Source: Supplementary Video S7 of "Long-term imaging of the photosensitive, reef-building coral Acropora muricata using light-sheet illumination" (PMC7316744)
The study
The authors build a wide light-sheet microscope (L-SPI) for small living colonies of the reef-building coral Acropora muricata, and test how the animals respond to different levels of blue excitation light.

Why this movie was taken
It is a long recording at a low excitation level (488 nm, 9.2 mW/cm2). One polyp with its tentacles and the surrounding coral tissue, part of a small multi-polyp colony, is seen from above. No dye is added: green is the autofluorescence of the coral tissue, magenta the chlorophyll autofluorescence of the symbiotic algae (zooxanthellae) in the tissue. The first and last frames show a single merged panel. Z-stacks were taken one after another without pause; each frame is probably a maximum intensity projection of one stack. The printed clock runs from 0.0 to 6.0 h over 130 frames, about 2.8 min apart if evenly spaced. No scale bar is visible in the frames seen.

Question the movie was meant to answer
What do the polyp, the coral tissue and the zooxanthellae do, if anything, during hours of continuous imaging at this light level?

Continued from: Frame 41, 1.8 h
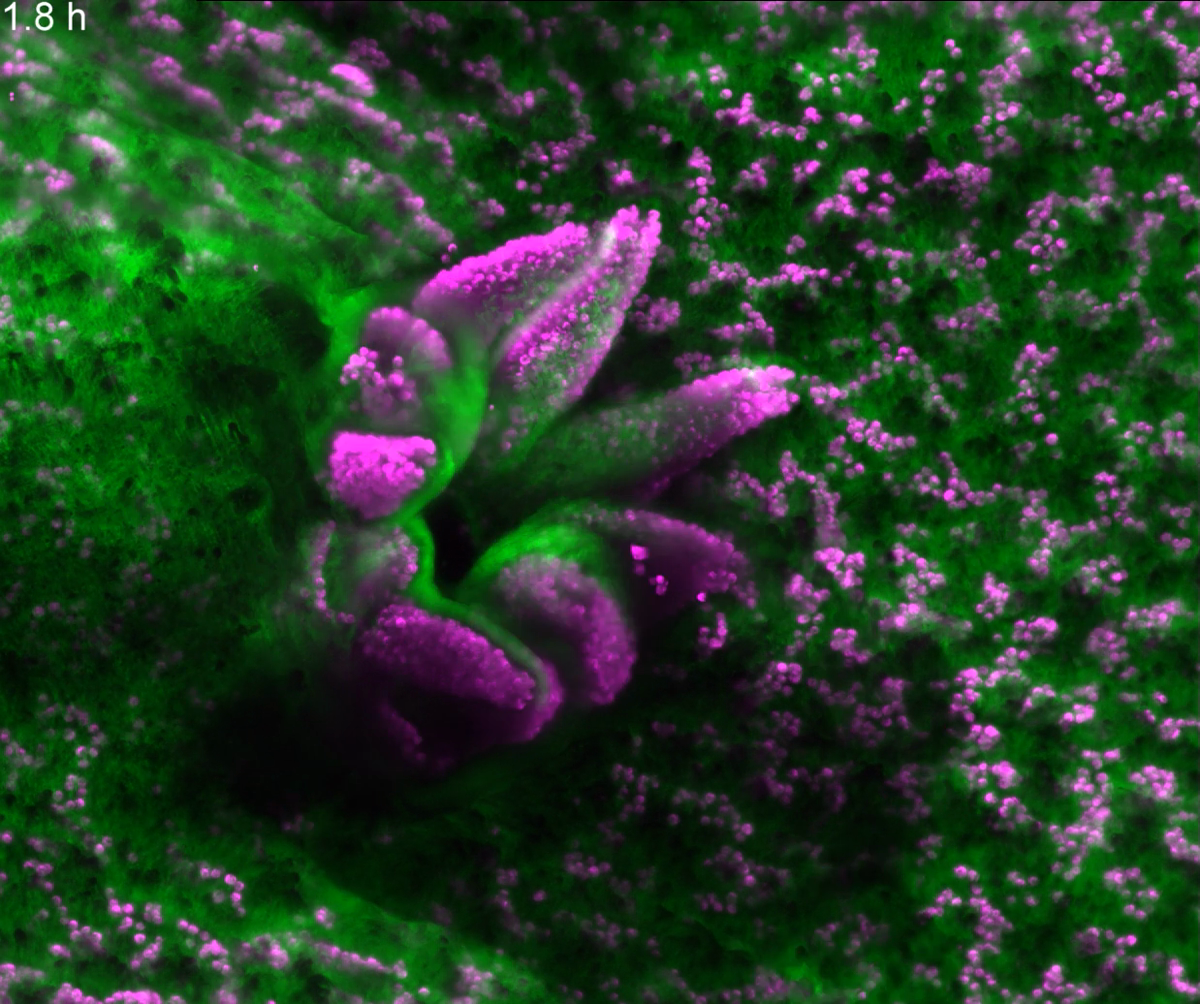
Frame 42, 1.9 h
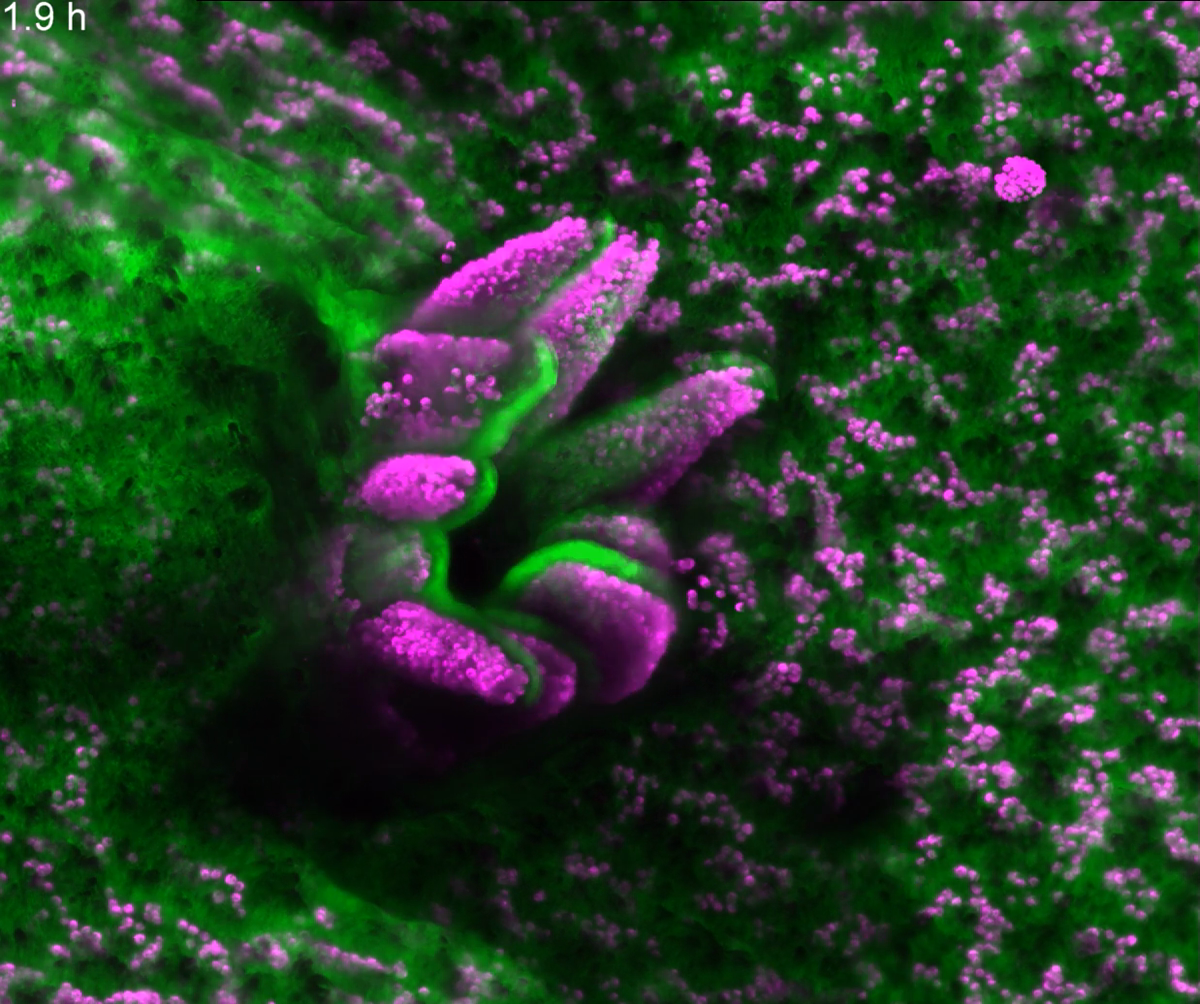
The polyp starts to reopen its broad upper tentacle while others shorten, so control still looks local. Within minutes the knob widens and extends toward the slender neighbour, and its bunched algae spread apart. This fits an unfolding, stretching wall as muscle relaxes and fluid refills the tube. The longest tentacle draws its tip back slightly, and the one behind the curled tentacle retracts or slips out of view, uncovering a coenosarc cluster. The bright particles there stay out beyond its tip instead of following it inward, so they are not embedded in that tentacle and probably sit in mucus or on the coenosarc surface.

Another chlorophyll-bearing body appears over the coenosarc, clearly resolved as a compact ball of dozens of round cells about the size of the symbionts. An expelled algal clump is possible: A. muricata releases both healthy and degraded algae even without heat stress [PMC4262390], although that work did not describe such balls. A small alga-hosting animal would fit too, and no release is seen. Coenosarc clusters keep their arrangement, so any shedding is minor, not bleaching.

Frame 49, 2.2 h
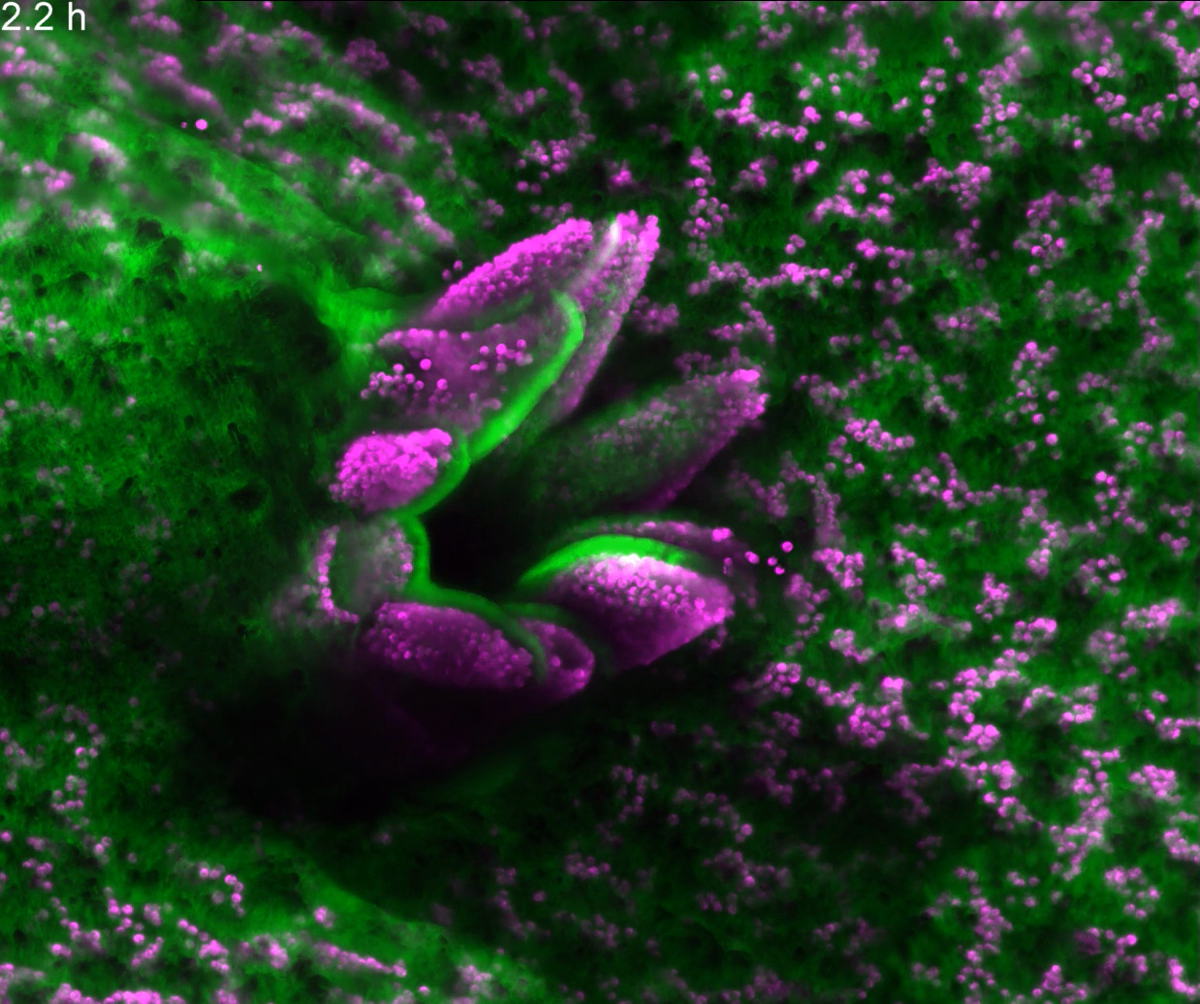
The polyp opens its crown further, mainly by straightening tentacles that had been bent or folded. The broad upper tentacle, a knob at 1.8 h, keeps lengthening toward its slender neighbour over about a quarter hour, and the curled tentacle opposite gradually points outward again. The small central tentacle and the one beside it shift outward, widening the central gap, probably through muscle relaxation and fluid refilling as the oral disc spreads. Brief flexing continues: the lowest tentacle bends down and recovers within a stack or two, while the longest collapses to a blunt lobe at 2.1 h and then re-extends.

The bright particles shift outward as the curled tentacle and the one behind it move, so mucus attached to the tentacle is likelier than the coenosarc surface. Balls of round cells turn up at different places over the coenosarc, one striped by movement during the stack at 2.0 h, so they are loose, drifting or swimming. Three images in one stack at 2.1 h may be separate bodies or one moving body caught more than once. Coenosarc clusters persist, with no visible bleaching.

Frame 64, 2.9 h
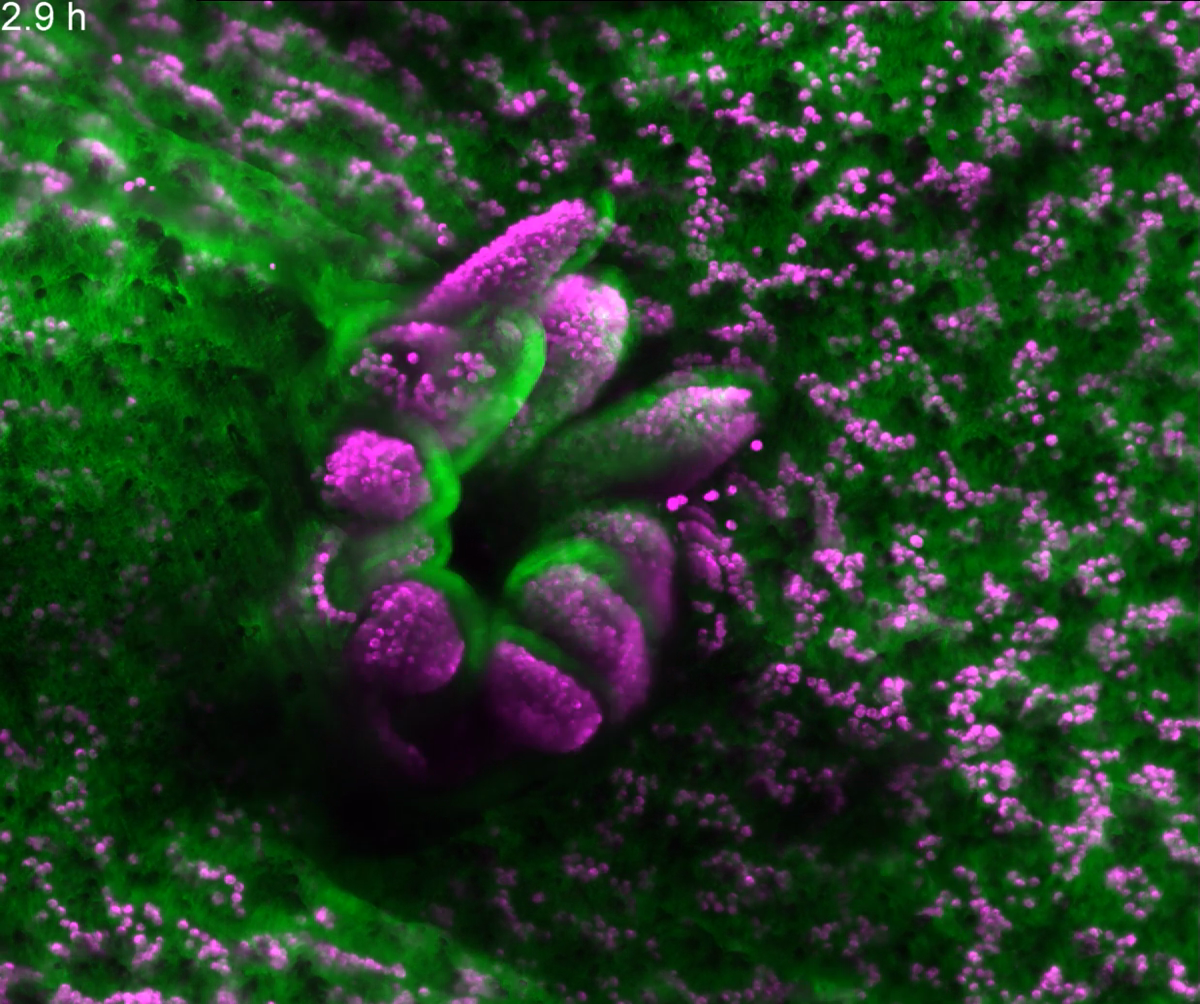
The polyp stays open for about half an hour with only isolated movements, then pulls in much of its crown at once. The broad upper tentacle bends over the gap at 2.3 h and recovers, and the lowest shortens near 2.7 h. The longest then collapses twice into a rounded dome, at 2.7 and 2.8 h, re-extending within a stack each time, as quick muscle shortening and refilling would produce.

By 2.9 h the slender, broad upper and small central tentacles are shorter and rounder, the two opposite curl, and the central gap narrows. This is the first change here to involve most tentacles, so the nerve net is probably coordinating muscle contraction. It remains partial, with the longest extended, and one event cannot distinguish spontaneous behaviour, touch or light as the trigger. The tentacle with ringed algae instead opens into full view, supporting cover over loss.

The bright particles shift toward the longest tentacle while nearby tentacles barely move, then do not follow the curling pair. That weakens firm attachment to those tentacles; a loose mucus strand is likelier. The coenosarc algae keep their pattern.

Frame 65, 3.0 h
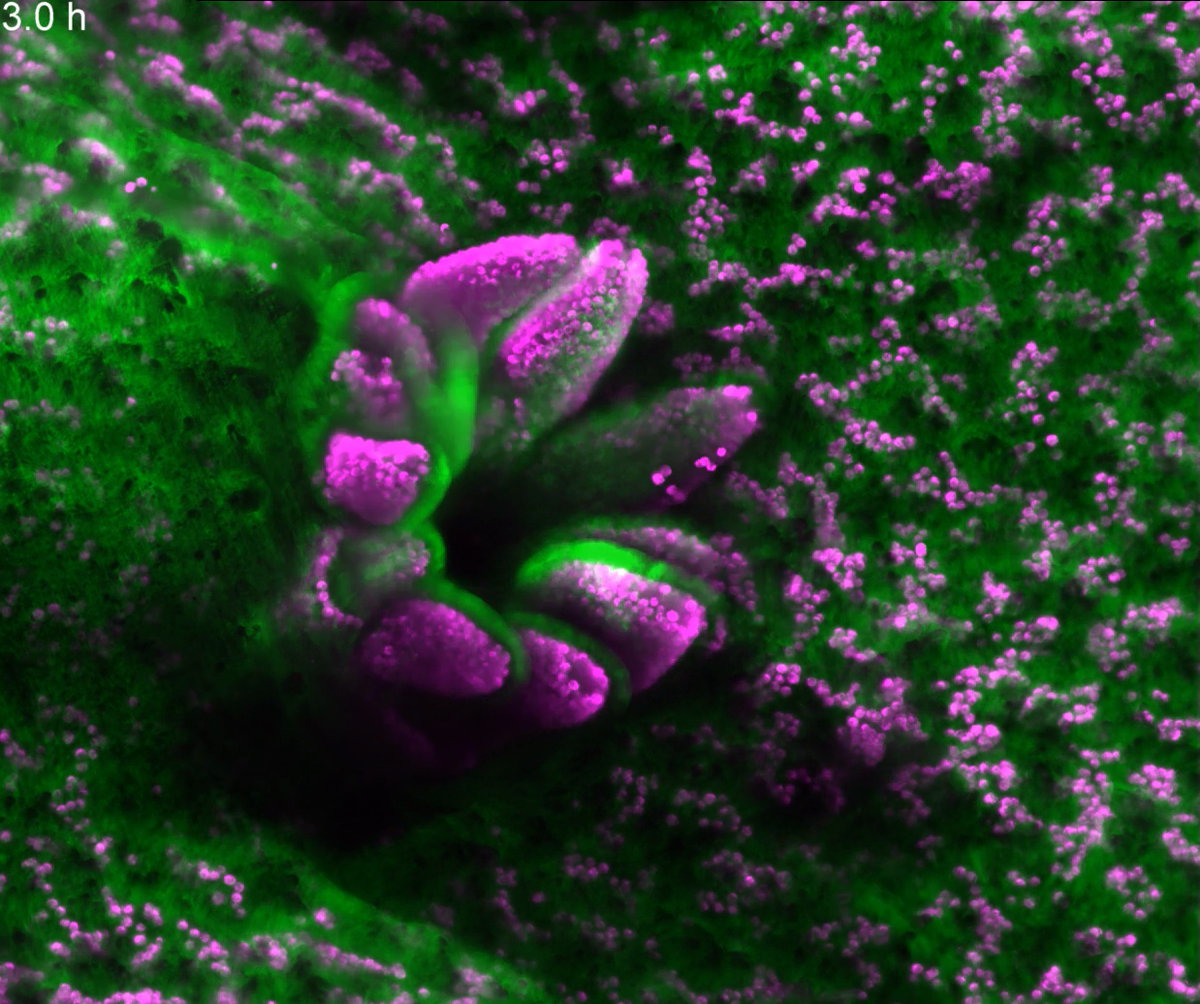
The polyp starts to reopen within minutes of the partial contraction at 2.9 h, so that coordinated pull-in was brief and did not lead to sustained withdrawal. The previously rounded tentacle beside the longest lengthens into a tapered tube, spreading its algae along the wall. The curled tentacle opposite also reaches outward. Both changes fit relaxing longitudinal muscle and returning fluid. Recovery is uneven: the uppermost tentacle shortens and thickens, the broad one beside it folds back from the central gap, and the lowest remains short. Local control therefore continues, and recovery under unchanged illumination makes persistent light-driven contraction unlikely so far.

The bright particles now lie over the longest tentacle, shifted from beside it toward its base while its tip stays nearly still. A moving mucus strand fits this better than embedded algae; cilia or water flow could be carrying it. A diffuse chlorophyll-bearing clump appears over the coenosarc, perhaps loose material again, but the surrounding clusters keep their pattern.

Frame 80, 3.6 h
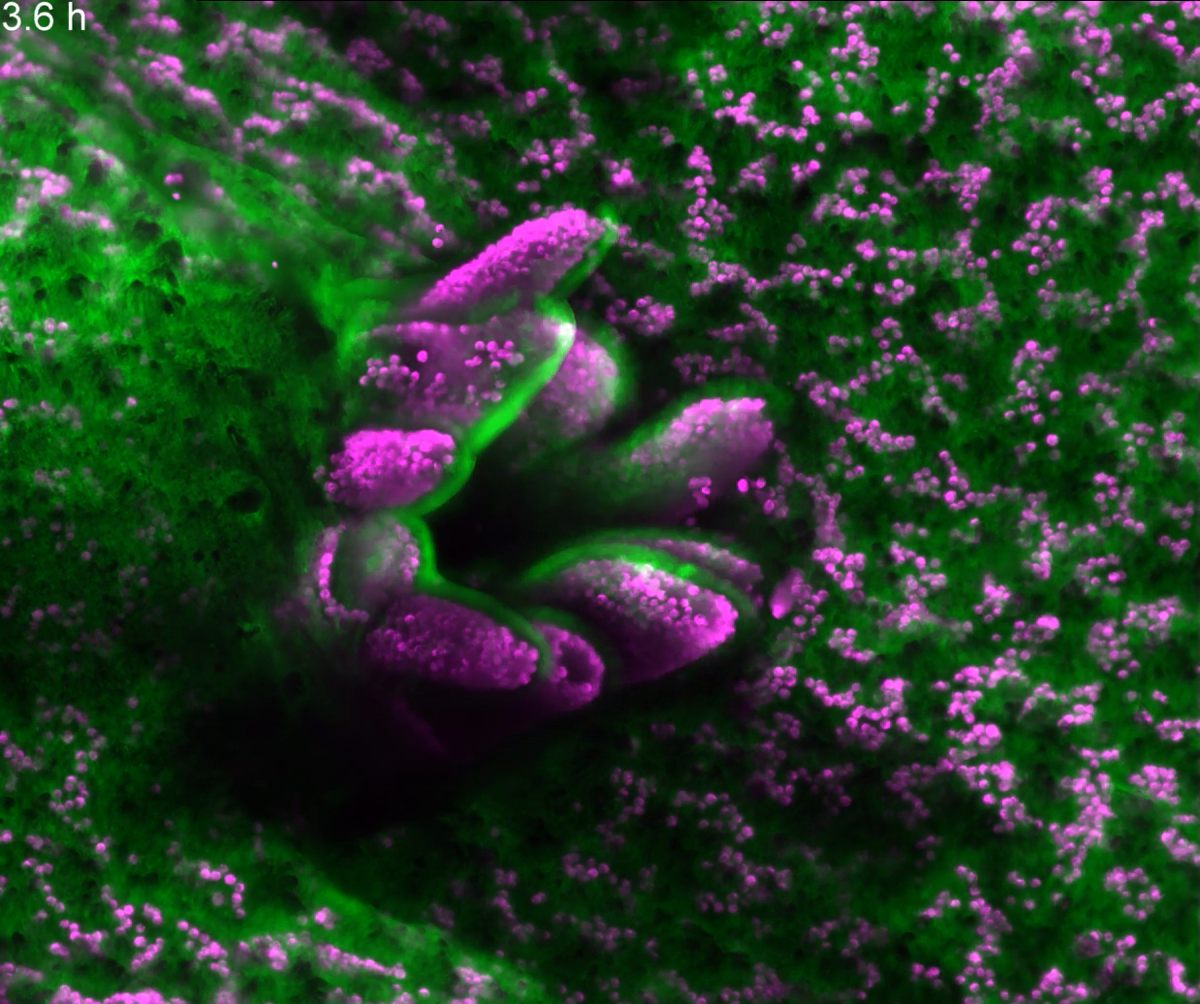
The polyp recovers from the 2.9 h pull-in within about one stack, but keeps contracting parts of its crown. The broad upper tentacle swings back across its neighbours, carrying its sparse algal groups in nearly the same arrangement, as expected from muscle relaxation and refilling. At 3.1 h a smaller group contracts: the broad tentacle opposite curls, the lowest and small central ones round up, and the broad upper shortens slightly. The longest and upper two stay extended, so this is regional, and it releases by about 3.2 h.

Other flexes are single. The longest tentacle shortens to a blunt lobe at 3.0 h and again at 3.4 h, re-extending each time. By 3.6 h the tentacle beside the longest has shortened or curled into a knob while most others stay extended. Contraction near the level of the 2.9 h event does not recur.

The bright particles stay out when the longest tentacle shortens, further support for a loose strand. From 3.2 h clumps of many alga-sized cells also lie against the outer tentacle tips, while a compact ball passes elsewhere, so more than one loose body is present. Repeated shedding or small alga-hosting animals could explain them; no release is seen, and the coenosarc clusters persist without visible bleaching.

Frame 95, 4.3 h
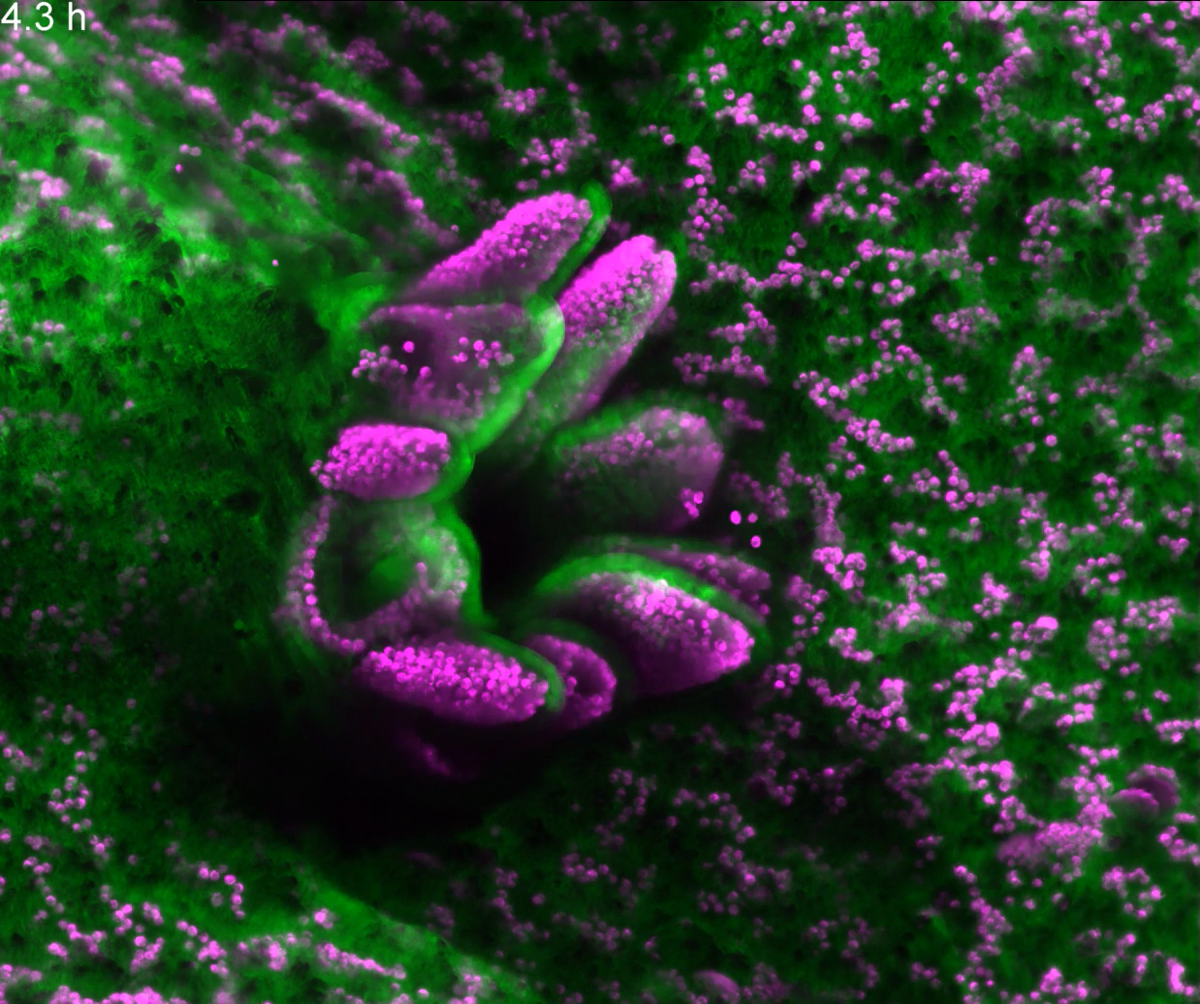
The polyp keeps its crown open over these 40 minutes, flexing tentacles singly or in small groups. The tentacle beside the longest unfolds from its knob within a stack and stays extended, spreading its algae into a clear lattice. Near 4.0 h contraction then moves round the crown in successive stacks: the longest collapses to a dome, the broad upper folds back from the central gap, and the broad one opposite curls down, all recovering by 4.2 h. A spreading nerve signal could time this, though chance overlap is possible. The broad upper and small central tentacles next round up together but recover by 4.3 h, a short neighbourhood contraction, not a repeat of the 2.9 h event.

By 4.3 h the longest tentacle shortens and thickens again, while the one between the small central and lowest tentacles, folded narrow at 4.2 h, swells broadly with algae lining its outer edge. Hollow tentacles share the gut cavity, so fluid displaced from one may help fill another, although tilting could also explain the broader view.

The bright particles again stay out as the longest tentacle shortens. Loose algal bodies keep appearing at 4.2-4.3 h, but the coenosarc clusters persist without visible bleaching.

